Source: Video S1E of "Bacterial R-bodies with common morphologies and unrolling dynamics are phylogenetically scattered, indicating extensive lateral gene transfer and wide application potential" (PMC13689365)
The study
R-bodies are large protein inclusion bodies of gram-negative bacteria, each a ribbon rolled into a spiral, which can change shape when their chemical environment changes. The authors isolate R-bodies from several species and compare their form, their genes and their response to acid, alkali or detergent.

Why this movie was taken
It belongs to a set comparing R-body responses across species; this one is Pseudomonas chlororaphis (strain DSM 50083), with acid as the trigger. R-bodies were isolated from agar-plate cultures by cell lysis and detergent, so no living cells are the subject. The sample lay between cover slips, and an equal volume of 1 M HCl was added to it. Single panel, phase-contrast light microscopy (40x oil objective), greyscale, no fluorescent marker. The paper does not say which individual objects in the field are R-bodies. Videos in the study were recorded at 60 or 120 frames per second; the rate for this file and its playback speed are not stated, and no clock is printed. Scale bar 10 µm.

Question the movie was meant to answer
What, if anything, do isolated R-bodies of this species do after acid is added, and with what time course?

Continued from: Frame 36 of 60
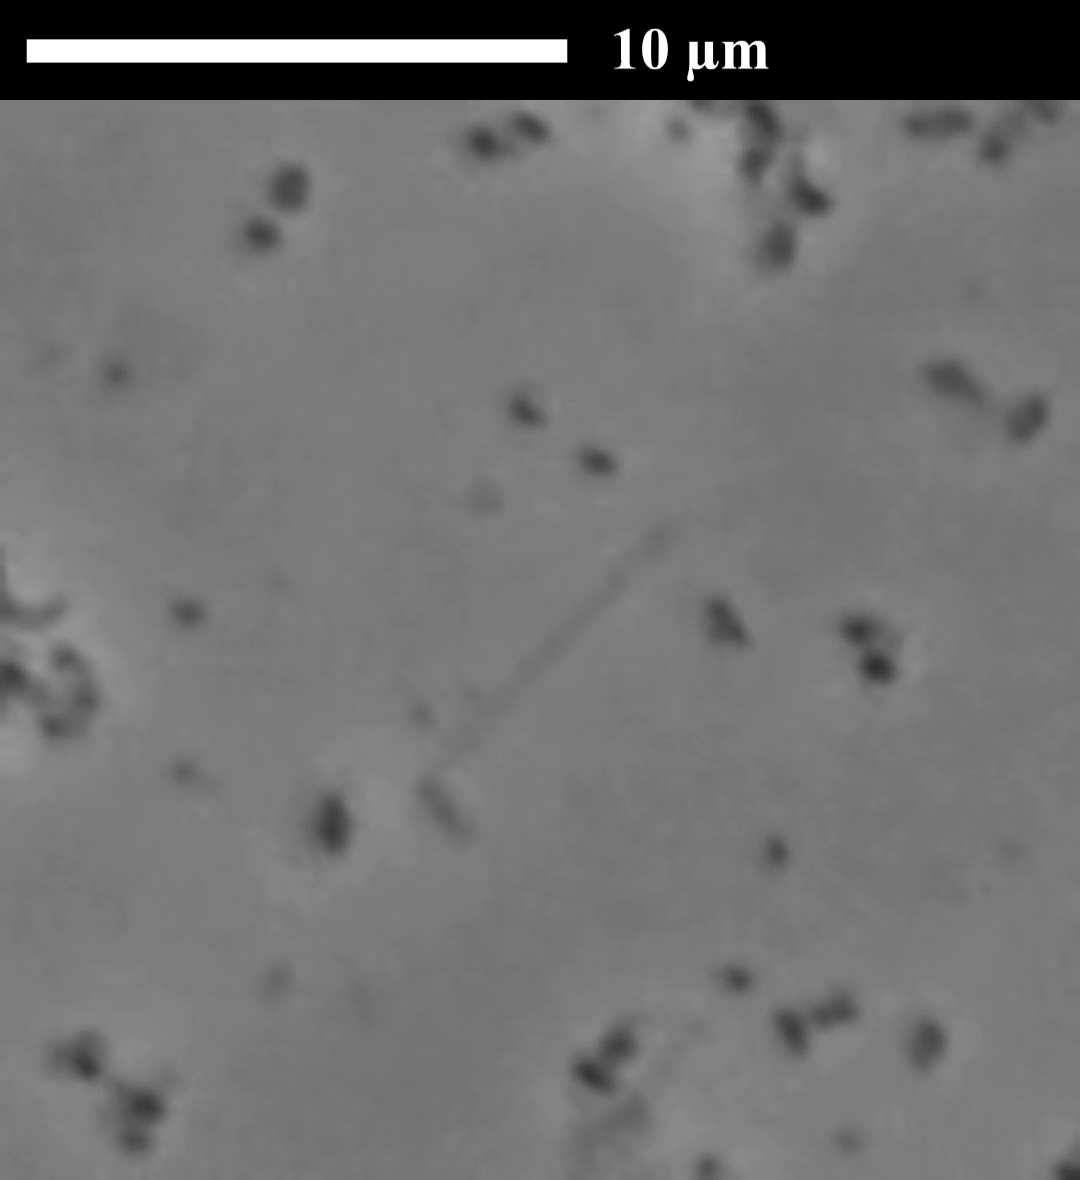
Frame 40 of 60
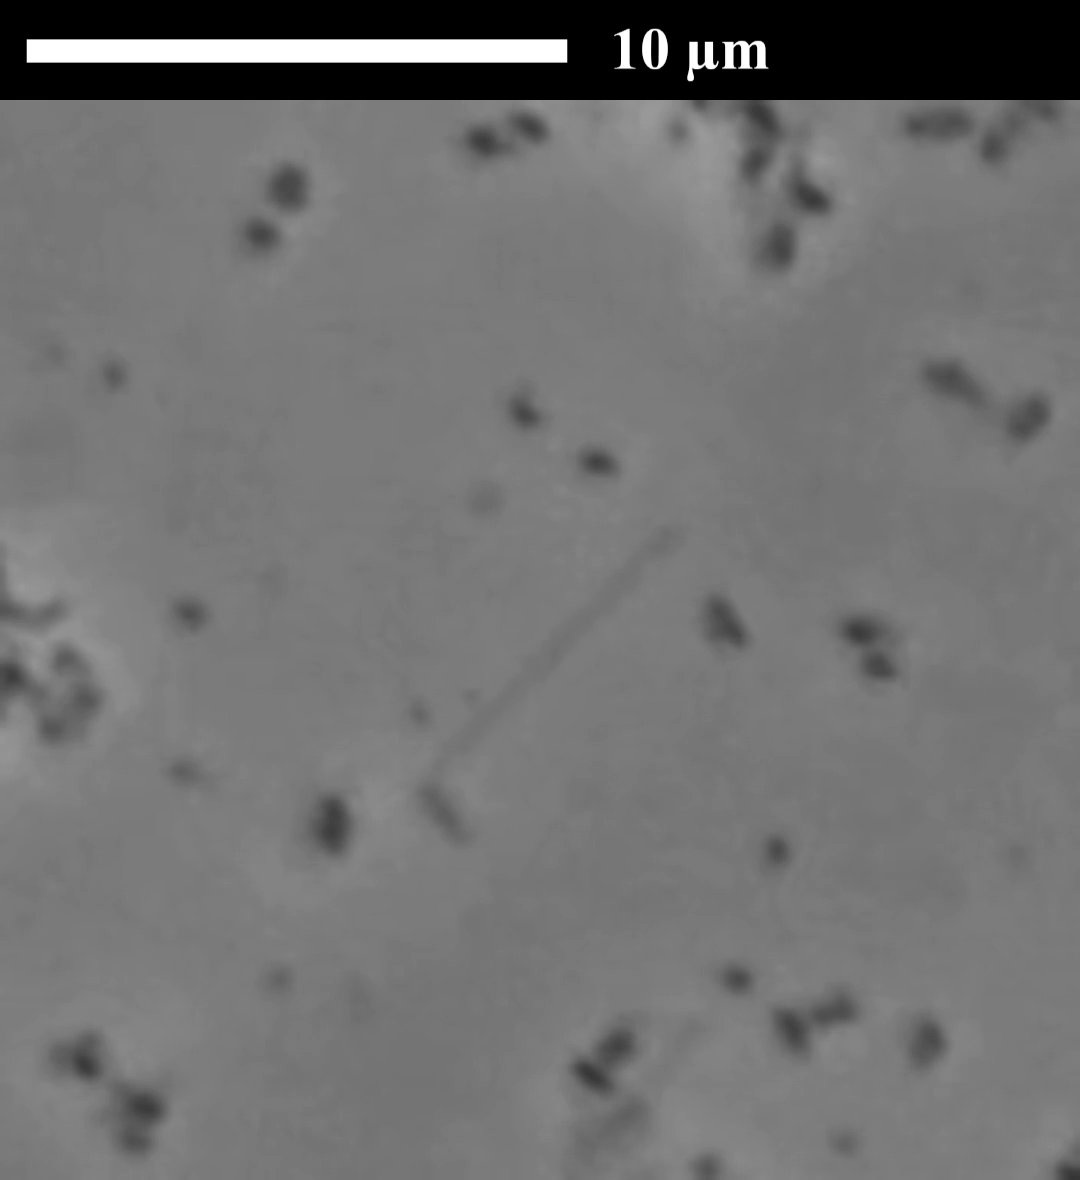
The fired R-body holds its extended state: the tube stays straight at about 6 to 6.5 µm, with no recoil, rewinding or break over four more frames. Its ends stay within about 0.2 µm and its contrast is now level, so the conversion is finished and the tube has settled near the focal plane, probably held by contact at one or more points.

The nearby pair may be about to add a second event. In the newest frame the lower body suddenly loses much of its contrast, and a very faint, broad streak lies beside it, away from its partner. Because single frames in this file can mix two moments, this is more likely the beginning of a conversion than a tilt or a change in height. The upper body keeps its compact form. The other single R-body candidates remain compact.

The blurred smudge travels about 3 µm in these frames past a small body without displacing it, as expected of an unattached particle above or below it. It has kept nearly the same heading since it entered the field, which random motion would rarely do, so liquid is probably flowing slowly at that height. Particles at the glass do not share the drift.

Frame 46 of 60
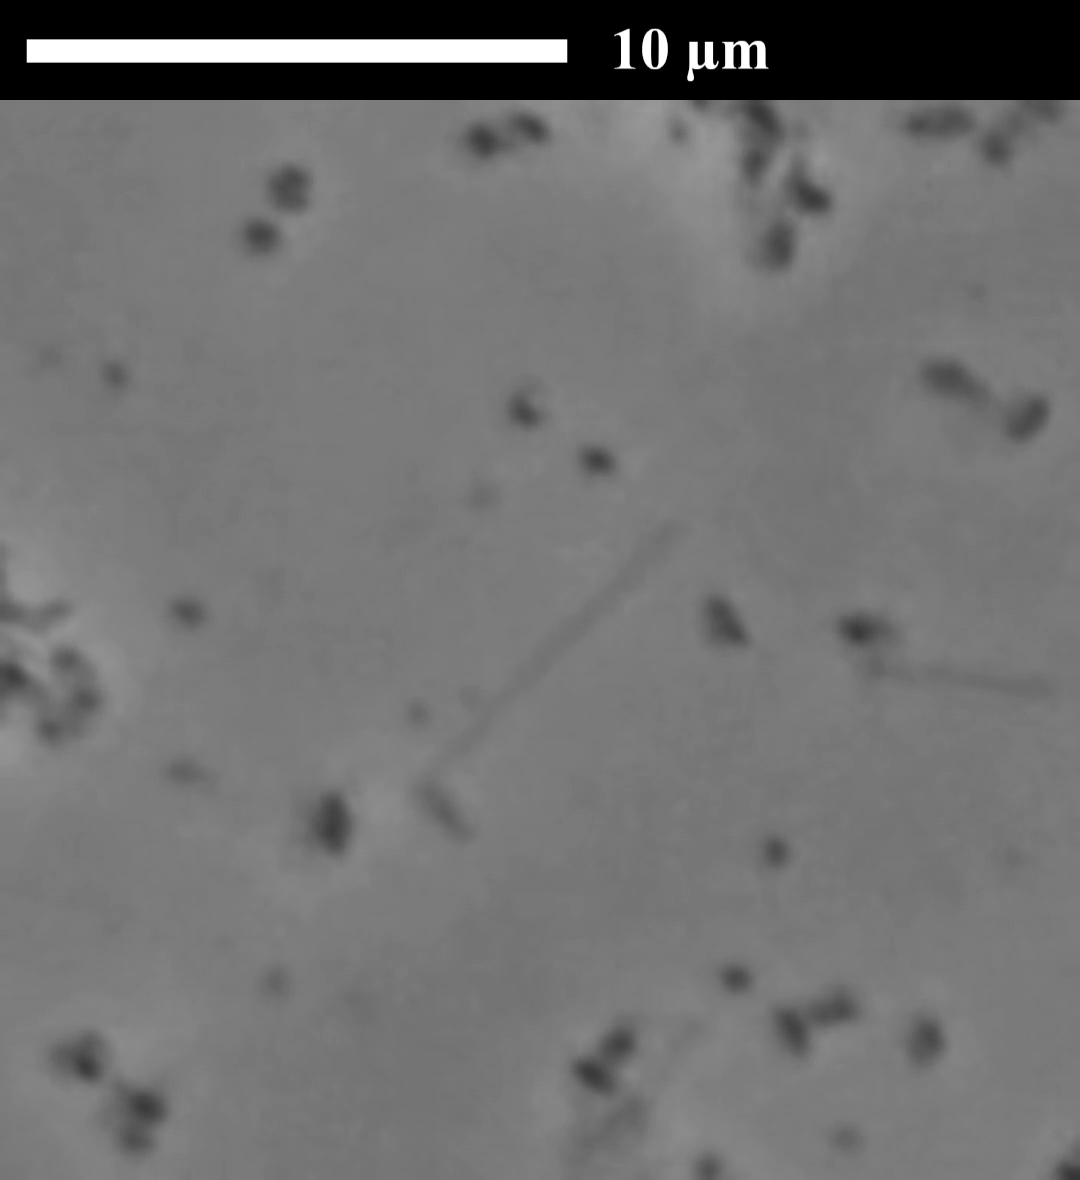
A second R-body has fired: the lower member of the pair, pale but still recognisable in the previous frame, becomes a faint, straight tube about 3.5 µm long. Its abrupt paling was therefore the conversion itself, caught in a mixed frame, so the whole change takes at most about two frame intervals. The tube extends away from its partner and keeps about that length for the next five frames. A dense body again disappears as a tube appears, strengthening the case that such bodies are coiled R-bodies and that acid is present.

This coil shows no partial strand beforehand, unlike the first, which advanced in steps before its final extension. The upper partner stays compact. Protons cross a micrometre in well under a millisecond, so local acidity poorly explains the difference between touching bodies; firing threshold, chance or identity fits better. The nine frames between the two final conversions also suggest that each coil releases independently.

The tube holds its angle, then swings several degrees about its partner end, probably still tethered there. It looks shorter than the first tube, still about 6 µm, perhaps from a shorter ribbon, tilt or incomplete extension.

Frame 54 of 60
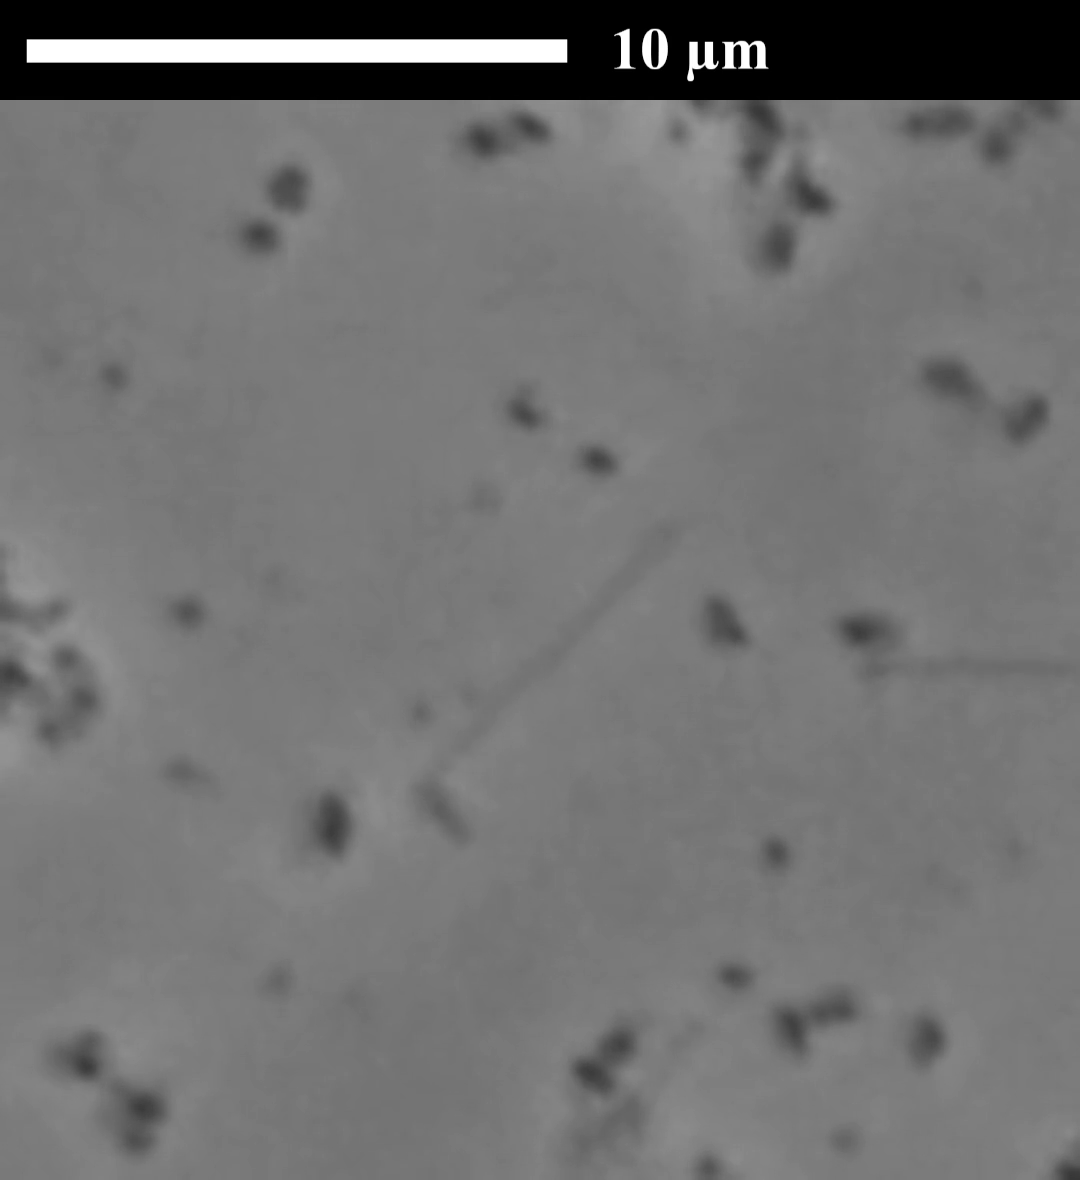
The second R-body remains extended and pivots as a stiff rod. Its tube swings about 6° around the end beside its compact partner, mostly within the first three frames, then keeps nearly the same angle. It stays straight as its far part sweeps sideways by a few tenths of a micrometre, so thermal motion about a tether is the likeliest cause; the first tube and nearby bodies do not move with it.

The visible part of the tube also grows from about 3.5 to 4 µm, reaching the edge of the field by the next frame. Settling flatter into focus or a late bit of extension could explain this. My last note's comparison with the first tube therefore no longer holds, because this tube's far end may lie out of view.

The first tube keeps its 6 to 6.5 µm length, and neither tube recoils. No other compact body fires, including the partner, so response in this field remains sporadic rather than a synchronous wave.

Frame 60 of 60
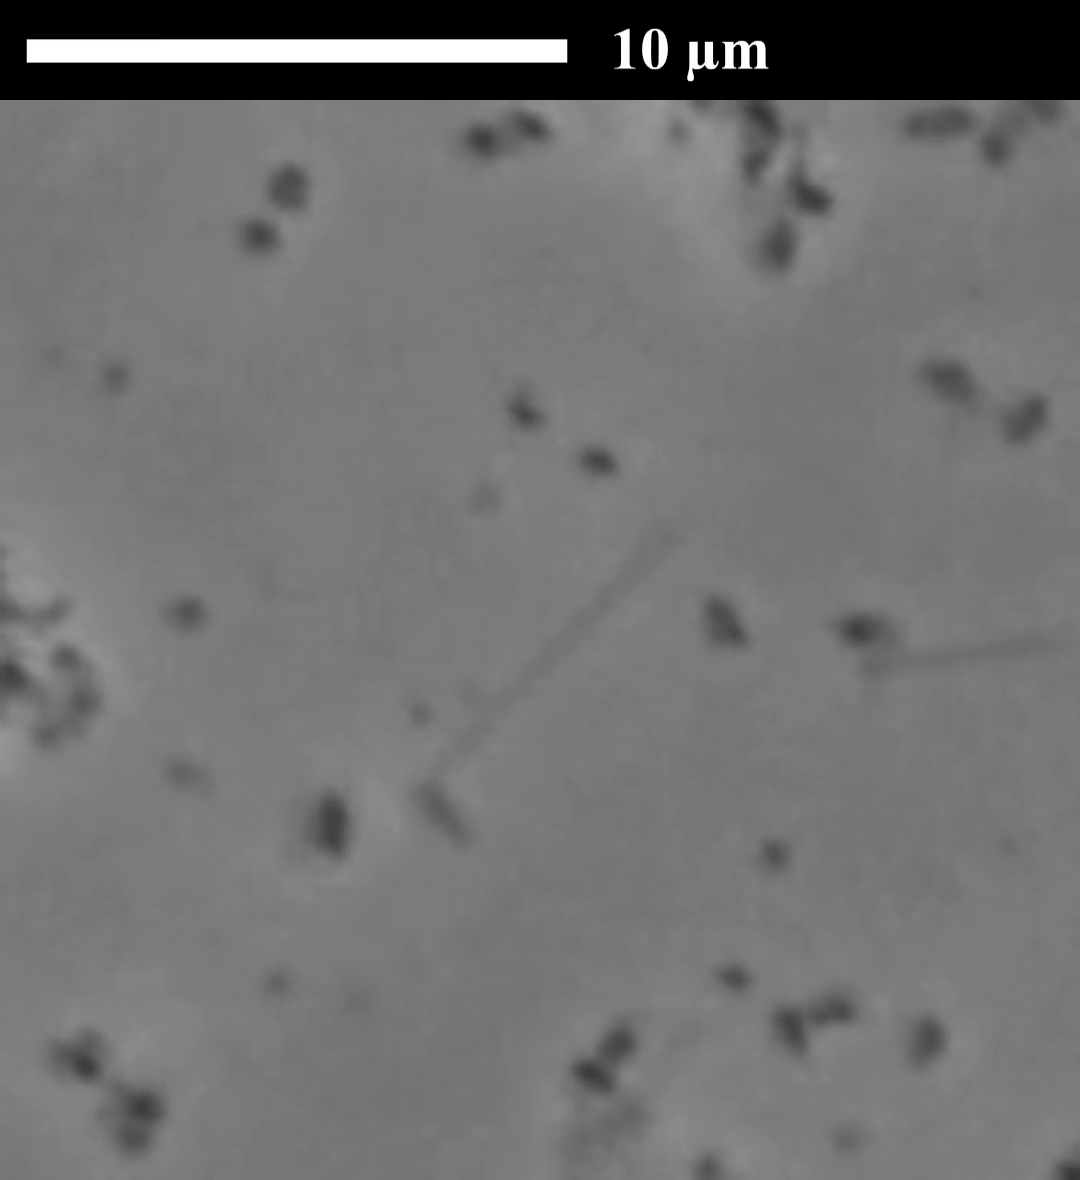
The second R-body stays extended and keeps pivoting as a stiff rod: after almost no turn in the first frame, its tube swings about 7° toward the compact partner's side while its near end stays put. It has now turned in one direction almost without pause, by more than 20° since it fired. Pure thermal motion about a tether would be expected to swing back at times, so a weak local flow, or slow relaxation at the attached end, probably adds to it. The tube stays straight throughout, so the extended lattice is evidently rigid at this scale.

Its far end now fades just short of the field edge, at about 3.5 µm. My last suggestion that it continues out of view is therefore weaker; this tube may really be shorter than the first, or its tip may tilt out of focus.

The first tube holds its length and position, and no further single body fires. In this field, then, only two extensions were caught, both without recoil: one preceded by partial steps, the other in a single jump. The remaining bodies may be slower, unresponsive or not R-bodies, and without a visible acid front their true delay after acid stays unknown.

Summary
R-bodies are protein ribbons coiled into hollow cylinders. In *Caedibacter*, acid switches the lattice to an extended state using energy stored in the protein, without ATP or a living cell. This movie has no clock, so times are frame numbers.

The single dense bodies looked compact through frame 26. One round body then moved in steps along a single line (about 0.1 µm around frame 17, 0.35 µm around frames 21–24, 0.6 µm around frames 27–28). From frame 28 a very faint strand about 1 µm long trailed behind it, so it had probably begun to unroll. At frames 32–33 the dense remainder disappeared, and a straight tube of 6 to 6.5 µm lay along the same line, persisting to frame 60. At frame 41 the lower member of a nearby pair, already fading in frame 40, became a second straight tube, about 3.5–4 µm long in view. It then turned stiffly around its near end by more than 20°, in one direction, probably still tethered there.

Neither tube recoiled. The other clearly visible single bodies stayed compact, whether slower, unresponsive or not R-bodies. A dark link in the crowded upper clump faded over frames 31–36 without a visible tube. Extension was therefore sporadic and, within this movie, one-way; the final conversions were abrupt, but one was preceded by partial steps.

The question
The movie answers it partly. At least two bodies, probably coiled R-bodies, converted to long, thin tubes. The first probably began by frame 28 at the latest, paused partly extended for about four frames, and finished at frames 32–33; the second converted between frames 39 and 41 with no visible preliminary strand. Each final step took no more than about two frame intervals, and the tubes remained extended to frame 60. Their size resembles *Pseudomonas aeruginosa* PA14 R-bodies, about 0.45 µm coiled and 5.5 µm extended (PMC8322103). Frames 25, 28, 32, 46 and 60 show the sequence.

Seconds cannot be assigned, because the frame rate, playback speed and moment of acid arrival are unknown, and some frames mix two moments. That acid was the trigger is likely from the experimental design, but no untreated control appears here. The fraction responding is also unknown, since the compact bodies that did not change may not be R-bodies.

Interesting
1. The two responders were among the densest, roundest bodies at the start, while many paler or irregular ones never changed. Density might mark intact, tightly coiled R-bodies. Confidence is low with two events, and the responder's dense partner did not fire. Measuring phase contrast before acid in many bodies, followed by electron microscopy of the same bodies, would test it.

2. Two nearby bodies finished extending nine frames apart, and a touching partner did not fire at all. Each coil may cross its own energy barrier by chance, or thresholds may differ. Moderate confidence that firing is asynchronous, low on the cause. Flow-cell pH steps with a pH dye, timing many firings, would separate the two.

3. The first body seems to unroll in stages: its dense remainder moved away from a fixed rear end, leaving a strand that later formed the rear of the full tube. The study's *Caedimonas varicaedens* recording shows a similar pause with a strand and a dense remainder. Coils may catch partway, from friction between turns or sticking to glass. Moderate confidence in the stages, since the strand is very faint and slow flow, suggested by an out-of-focus particle drifting in a similar direction, could have pushed the body. High-speed imaging of R-bodies anchored at a labelled end, in still liquid, would tell.

